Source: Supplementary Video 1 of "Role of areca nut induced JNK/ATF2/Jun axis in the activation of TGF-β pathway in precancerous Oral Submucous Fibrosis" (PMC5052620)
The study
The authors treat cultured human epithelial cells with a water extract of areca nut, the chewed nut linked to the precancerous disorder oral submucous fibrosis, and test which signalling pathways respond and how they relate to TGF-β signalling.

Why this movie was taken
It tests a possible early response to the extract. Serum-starved HaCaT cells (an immortalised human keratinocyte line) were loaded for 10 minutes with Fluo-4 AM in calcium-free buffer, washed and filmed live. Fluo-4 is a dye whose green fluorescence brightens as intracellular calcium rises. It is a single-panel field, excited at 488 nm on an inverted spinning disk microscope, magnification 10X. Areca nut extract (5 µg/ml) was added after 1 minute of baseline recording. The stated total is 18 minutes and the stated rate is 10 s per frame, but the file has 174 frames, so the exact frame interval is uncertain. No clock or scale bar is visible in the frames supplied.

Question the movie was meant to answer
Does intracellular calcium change after areca nut extract is added, and if so, when and in which cells?

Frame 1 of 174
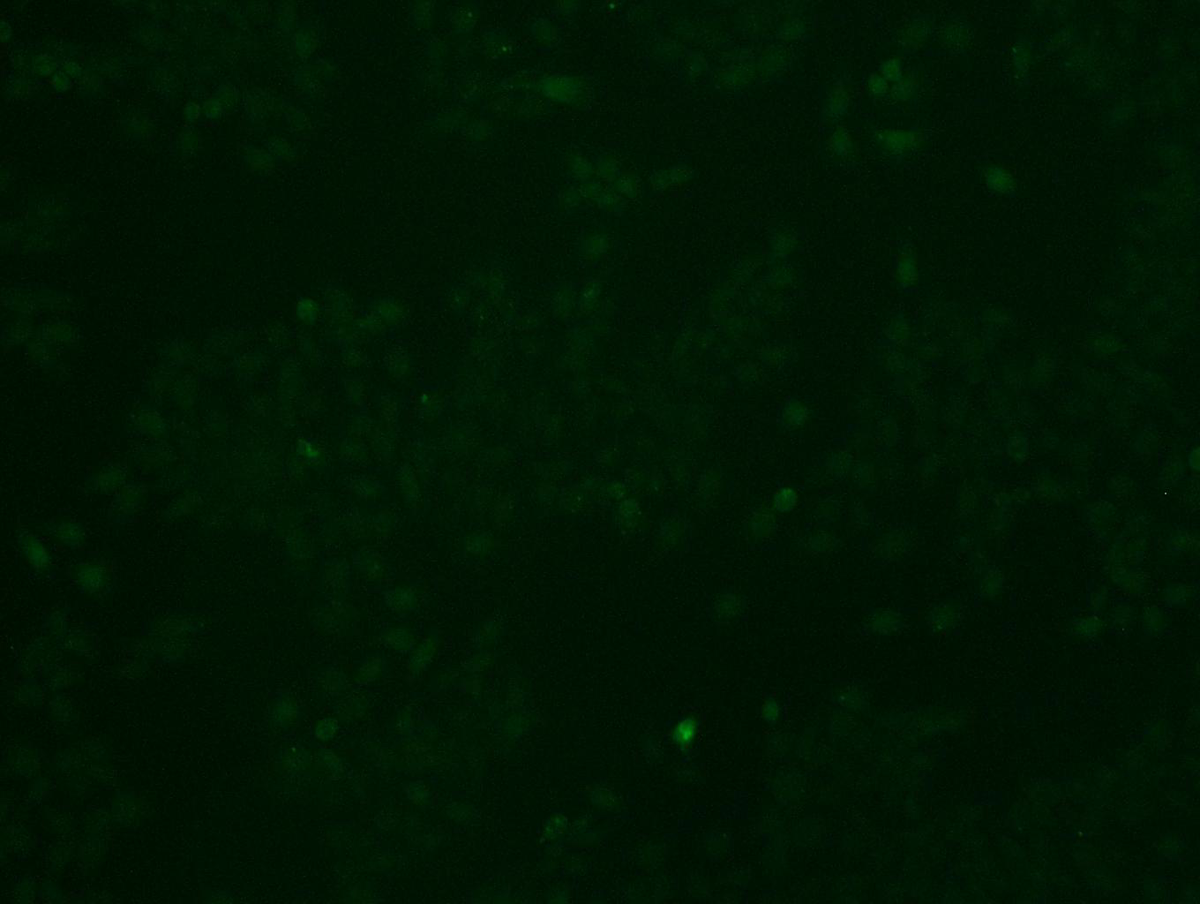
These HaCaT keratinocytes are at rest, holding free cytosolic calcium low. In HaCaT cells measured with a ratiometric dye, that level was about 50 nM in intact sheets and nearly 100 nM beside a scratch (PMC3640006), kept there by pumps that export calcium across the plasma membrane or return it to the endoplasmic reticulum. Receptors coupled to phospholipase C can break this state: IP3 opens channels in the reticulum, and store depletion then opens entry channels in the plasma membrane. The raised calcium can activate kinases, phosphatases and transcriptional programmes, which is why an early calcium rise could link areca nut extract to slower signalling such as the TGF-β pathway. Esterases inside the cells trap Fluo-4, so each cell reports its own calcium.

Before the extract arrives, most cells in the epithelial islands are only faintly above the empty gaps between them, as expected of quiescent, serum-starved cells. A few are brighter: rounded single cells and small clusters, and one intense cell low in the field. These probably are thicker, loaded more dye, or are stressed or dying with poor calcium control. Fluo-4 is not ratiometric, so one frame cannot separate dye content from calcium; the test is whether each cell brightens against its own baseline. Loading was calcium-free, but the bath's calcium during filming is not stated, so the source of any rise will remain open.

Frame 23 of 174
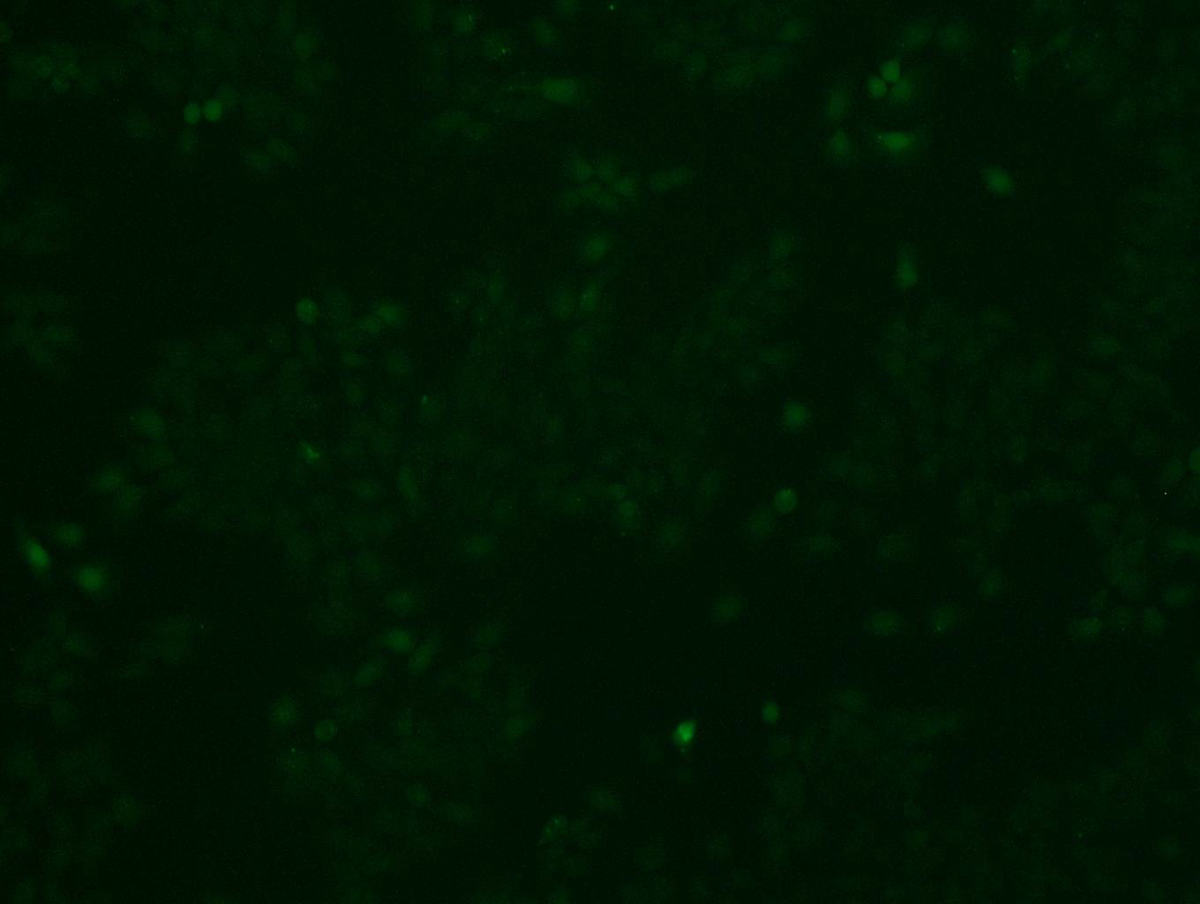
A rounded pair of keratinocytes gives the first clear calcium response: both cells hold a flat baseline, then about double their Fluo-4 signal within one or two frames around frame 21, some 1 to 2 minutes after the extract should have arrived (frames 7 to 11, depending on the true frame interval). A jump that fast, in two touching cells almost together, fits release from the endoplasmic reticulum or a sudden opening of entry channels, and slow dye processing cannot produce it.

A second, slower change is less easy to credit to the extract. Two of the three loosely spaced cells beside the large left-hand island, and several cells of the bright cluster in the upper right, brighten steadily, by about 1.5- to 1.8-fold by frame 23. But they are already climbing in the first seven frames, and the steepest climber keeps almost the same slope through the expected addition. Continued de-esterification of Fluo-4 after only 10 minutes of loading would do this, as would a calcium leak that began before filming. Cells along the island's margin climb more gently.

Most of the epithelium is still within about a fifth of its own baseline, and no wave passes between cells. The intense cell low in the field falls slightly rather than rising, so its signal predates the extract.

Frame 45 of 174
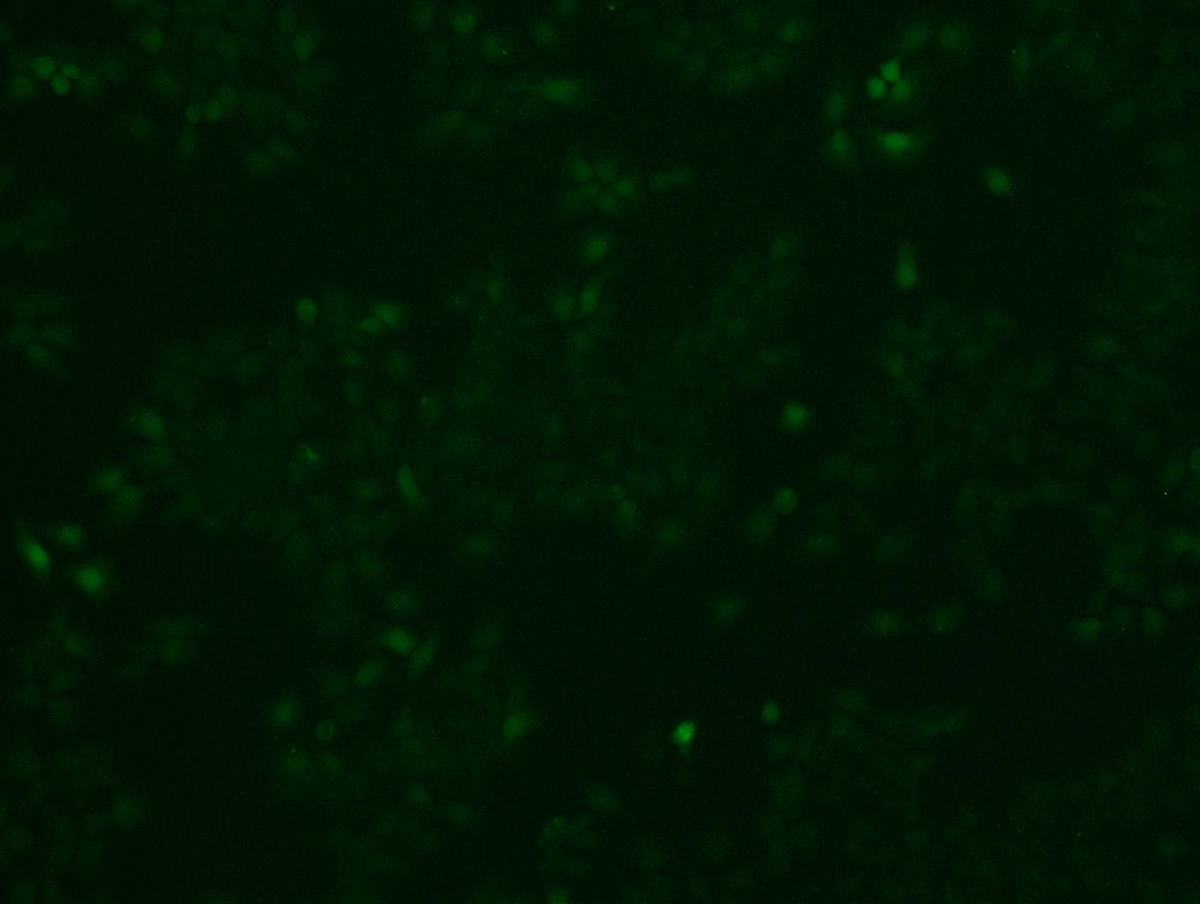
A burst of calcium transients now runs through the epithelium, in island interiors as well as margins. Of about 370 cell positions that can be followed, roughly fifty begin a rise-and-fall in this interval, most of them faint cells, whereas almost none did before frame 20. Each typically rises within one to three frames and stays above half height for about 17 frames, near 2 to 3 minutes. A fast rise with slow recovery fits store release or entry followed by pumping, and dye de-esterification cannot make a signal fall. Unstimulated HaCaT cells also fire, but those transients were smaller, repeated, and lasted about 13 seconds (PMC3640006).

The rounded pair recovers slowly: still well raised at frame 27, half recovered by about frame 33, close to baseline by frame 45. In the corner cluster one cell more than triples its signal at frames 31 to 33, two neighbours double at frames 35 to 37, and an outer cell follows at frames 38 to 42. This order suggests local coupling, perhaps by IP3 through gap junctions or by released ATP. No single wave sweeps the field.

A cell at a lower island's edge and an elongated cell in the left-hand island step up around frames 40 to 47 without falling back, which probably reflects maintained entry. The rosette and the loose cells keep climbing slowly.

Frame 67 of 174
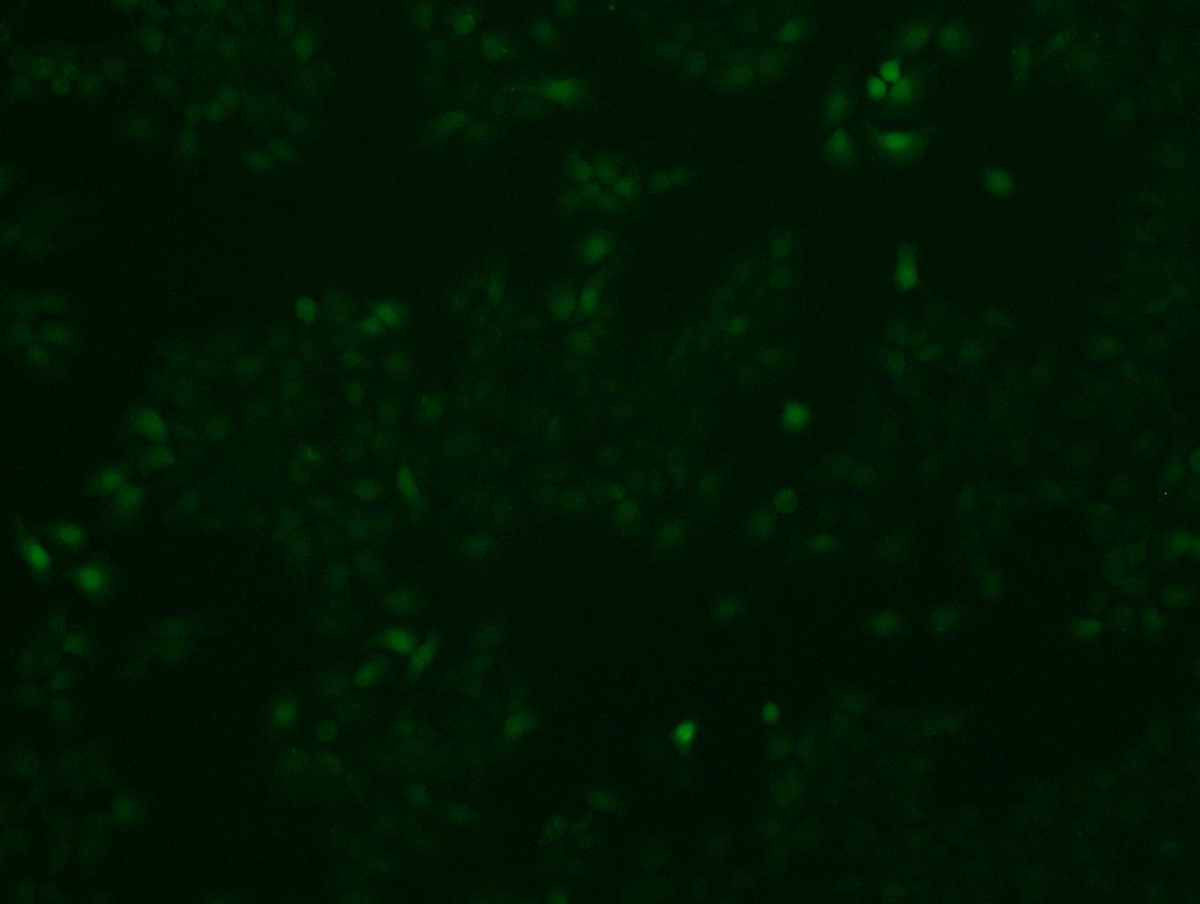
The burst of transients is waning, with about half as many new ones as in the previous interval, but it includes the strongest. A spindle-shaped cell near the top edge more than doubles its signal in one frame at frame 49, in its thin process as well as its body. It peaks near frame 51, is still more than halfway up at frame 56 and is down by about frame 59, so it stays above half height for roughly a minute to a minute and a half. Its neighbours do not follow. That suggests IP3-driven release inside one cell, ended by channel inactivation and pumping, although a burst of calcium entry would look the same. It settles above its earlier level, so part of its signal is maintained.

A cell on the lower edge of the left-hand island fires at about frames 53 to 62, and a cell of the nearby loose pair at nearly the same time, across a gap. The corner cluster's cells recover at different rates: the one that fired first is back by frame 49, while its two bright neighbours take until about frame 65. Each cell therefore seems to clear its own load even if the starts were coupled.

The slow climb continues, and about half of the cell positions are now more than a quarter above their own baseline. Isolated cells gain total signal without changing size, so a focus shift does not explain it; calcium or maturing dye could.

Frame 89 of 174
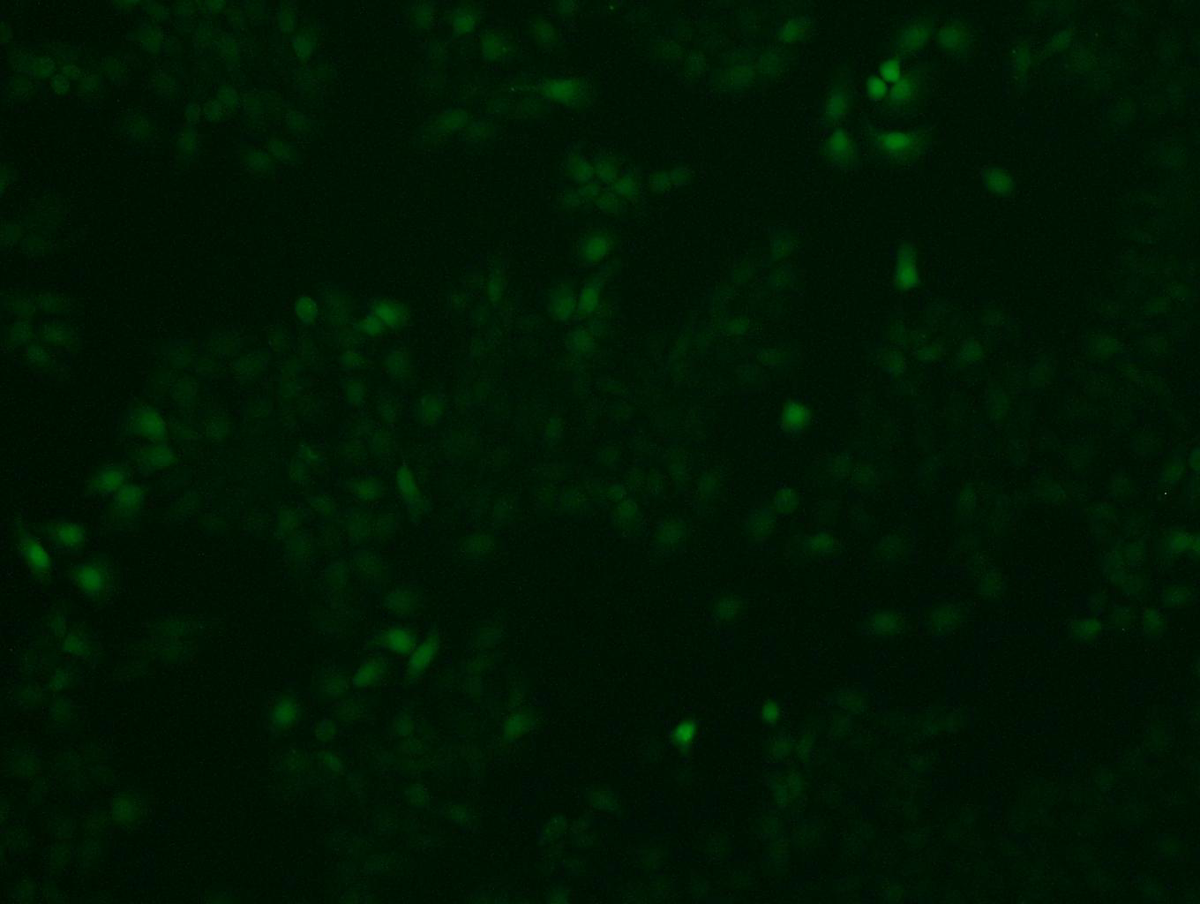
The keratinocytes are still climbing, not holding a plateau: cells that had brightened gain a further tenth or so over this interval, and most of them take part. The margin cells of the left-hand island and the elongated cell beside the bright group in the lower-left island rise most plainly, by about a fifth to a third. The brightest loose cells beside the left-hand island have levelled off instead, while their dimmer companion still rises. Cells therefore reach their ceilings at different times, with the earliest climbers first.

Rapid transients have become rare. One faint cell in the lower-left island flares at about frames 86 to 89, and only a few others make small rises. The rounded pair stays at its original baseline. The corner cluster does not fire again but creeps upward.

The separation of the two behaviours in time is informative: a burst of release that has largely ended, and a slow change that has not. Slow calcium entry outpacing export would give such a climb, if the bath contains calcium. In immune cells, areca nut extract drove mostly calcium influx, only partly through store-operated channels (PMC5773534). Fluo-4 still being freed by esterases would also give a smooth climb that slows with time, so the climb alone is weak evidence for more calcium.

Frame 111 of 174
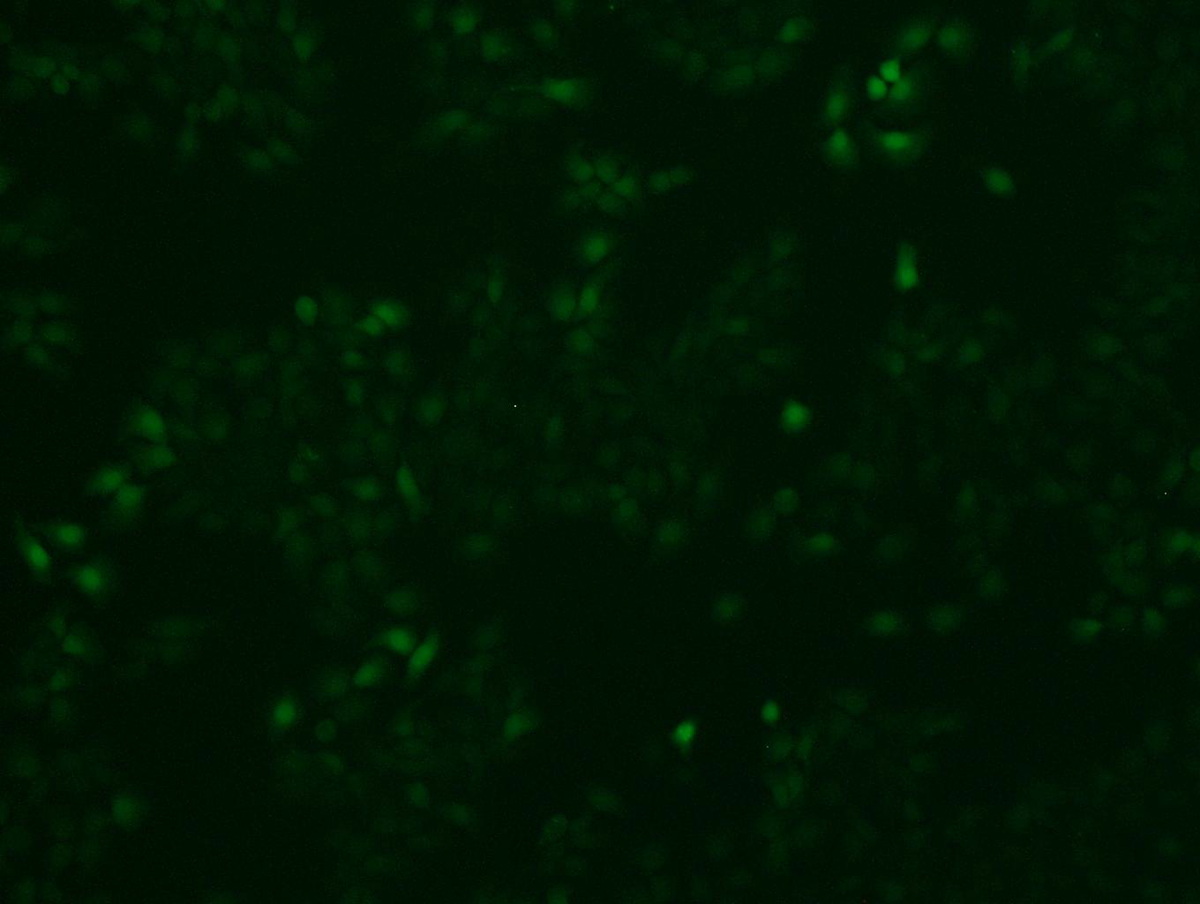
The climb slows but has not stopped: the keratinocytes that had brightened gain a further 8 per cent or so over these roughly 2 to 4 minutes. The bright group of the lower-left island and several cells of the upper-right cluster rise by a tenth to a quarter, and the small rounded cell beside the intense one low in the field does the same. The brightest loose cells beside the left-hand island are flat.

A smooth rise that slows in cell after cell looks like an approach to a limit. That limit could be a new balance of calcium entry and pumping, or simply the point where esterases have freed most of the dye, and the two cannot be separated here. The cells keep their shape and their dye, so there is no sign of gross membrane failure.

The faint cell in the lower-left island that flared near frame 88 recovers by about frame 103, and a very faint cell in the lower-right sheet flickers up near frame 107. Such isolated events are few, so the earlier burst has not resumed. About two-thirds of the cell positions are now a quarter or more above their own baseline, though many remain dim in absolute terms, including those deep in the left-hand island.

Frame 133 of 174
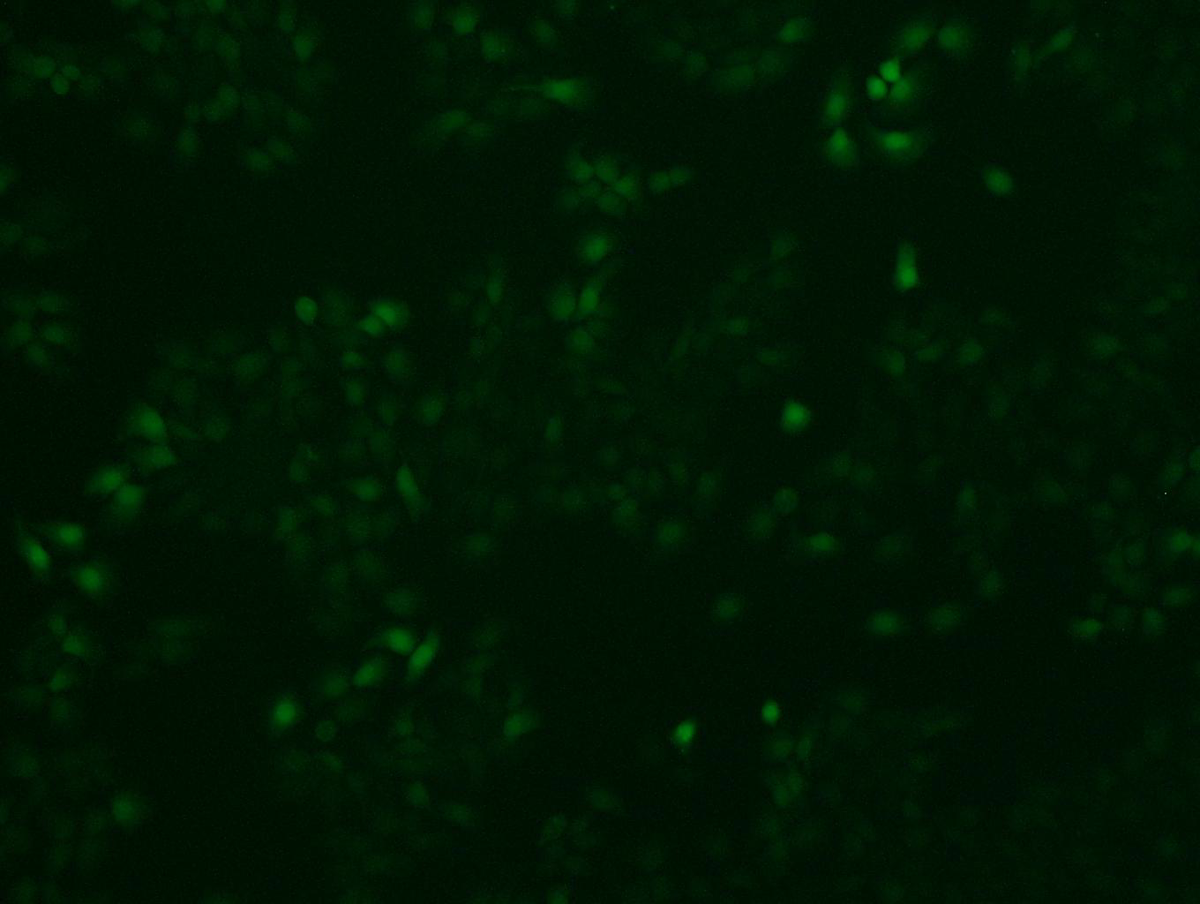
The keratinocytes are levelling off, now roughly 13 to 21 minutes after the extract should have arrived, and their courses separate. The brightest loose cells beside the left-hand island begin to dim by about 5 per cent, the island's margin cells flatten, and the bright lower-left cells and the rosette still creep up. Cells that climbed first are the first to turn over, as expected if each follows the same slow course from a different start.

Low in the field two rounded cells diverge: the intense one starts to fade, by about 8 per cent, while its small neighbour brightens by about a sixth. Bleaching common to the whole field would not raise one and lower the other. The fading cell may be recovering, losing dye or bleaching faster because it is brighter; the rising one may be losing calcium control.

I see no clear new transient among the bright cells. The absence suggests that the early signalling has subsided, perhaps through receptor desensitisation, IP3 breakdown or partly emptied stores. Briefer events, such as the 13-second spontaneous transients described in HaCaT cells (PMC3640006), could be missed at this frame interval. No wave spreads.

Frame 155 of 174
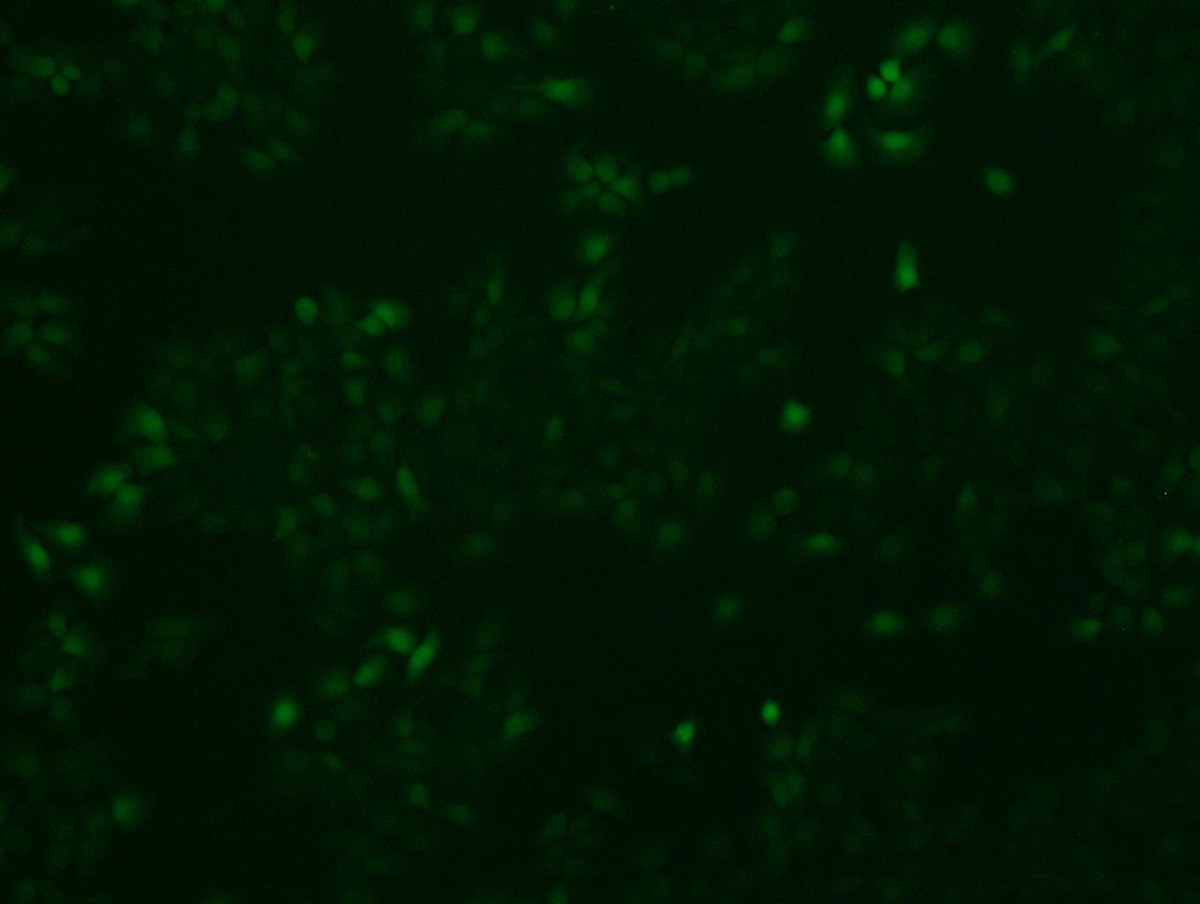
Most keratinocytes are near their ceiling, and the average cell that had brightened gains only about 3 per cent over these roughly 2 to 4 minutes. The brightest loose cells beside the left-hand island keep dimming, and the margin cells are flat. The small rounded cell low in the field does the opposite: it brightens by about a quarter, faster than before, and by about frame 148 it outshines its fading intense neighbour. A rise that accelerates while others level off does not look like dye maturation, and probably means that this cell is losing calcium control.

One cell at the lower tip of the right-hand island gives a modest transient between about frames 142 and 152, some 13 to 23 minutes after the extract should have arrived. Transients therefore have not stopped entirely, though the burst has not resumed and the rounded pair remains at baseline.

Whether a calcium signal is brief or sustained matters downstream. In B lymphocytes, low sustained calcium favours the calcineurin target NFAT, whereas large brief spikes favour NF-κB and JNK. A single transient here could similarly select particular kinases or transcription factors, but that is a guess. Removing external calcium, or chelating calcium inside the cells, should lower a real sustained rise and leave a mere excess of dye largely unchanged if the chelator brings calcium only to its resting level.

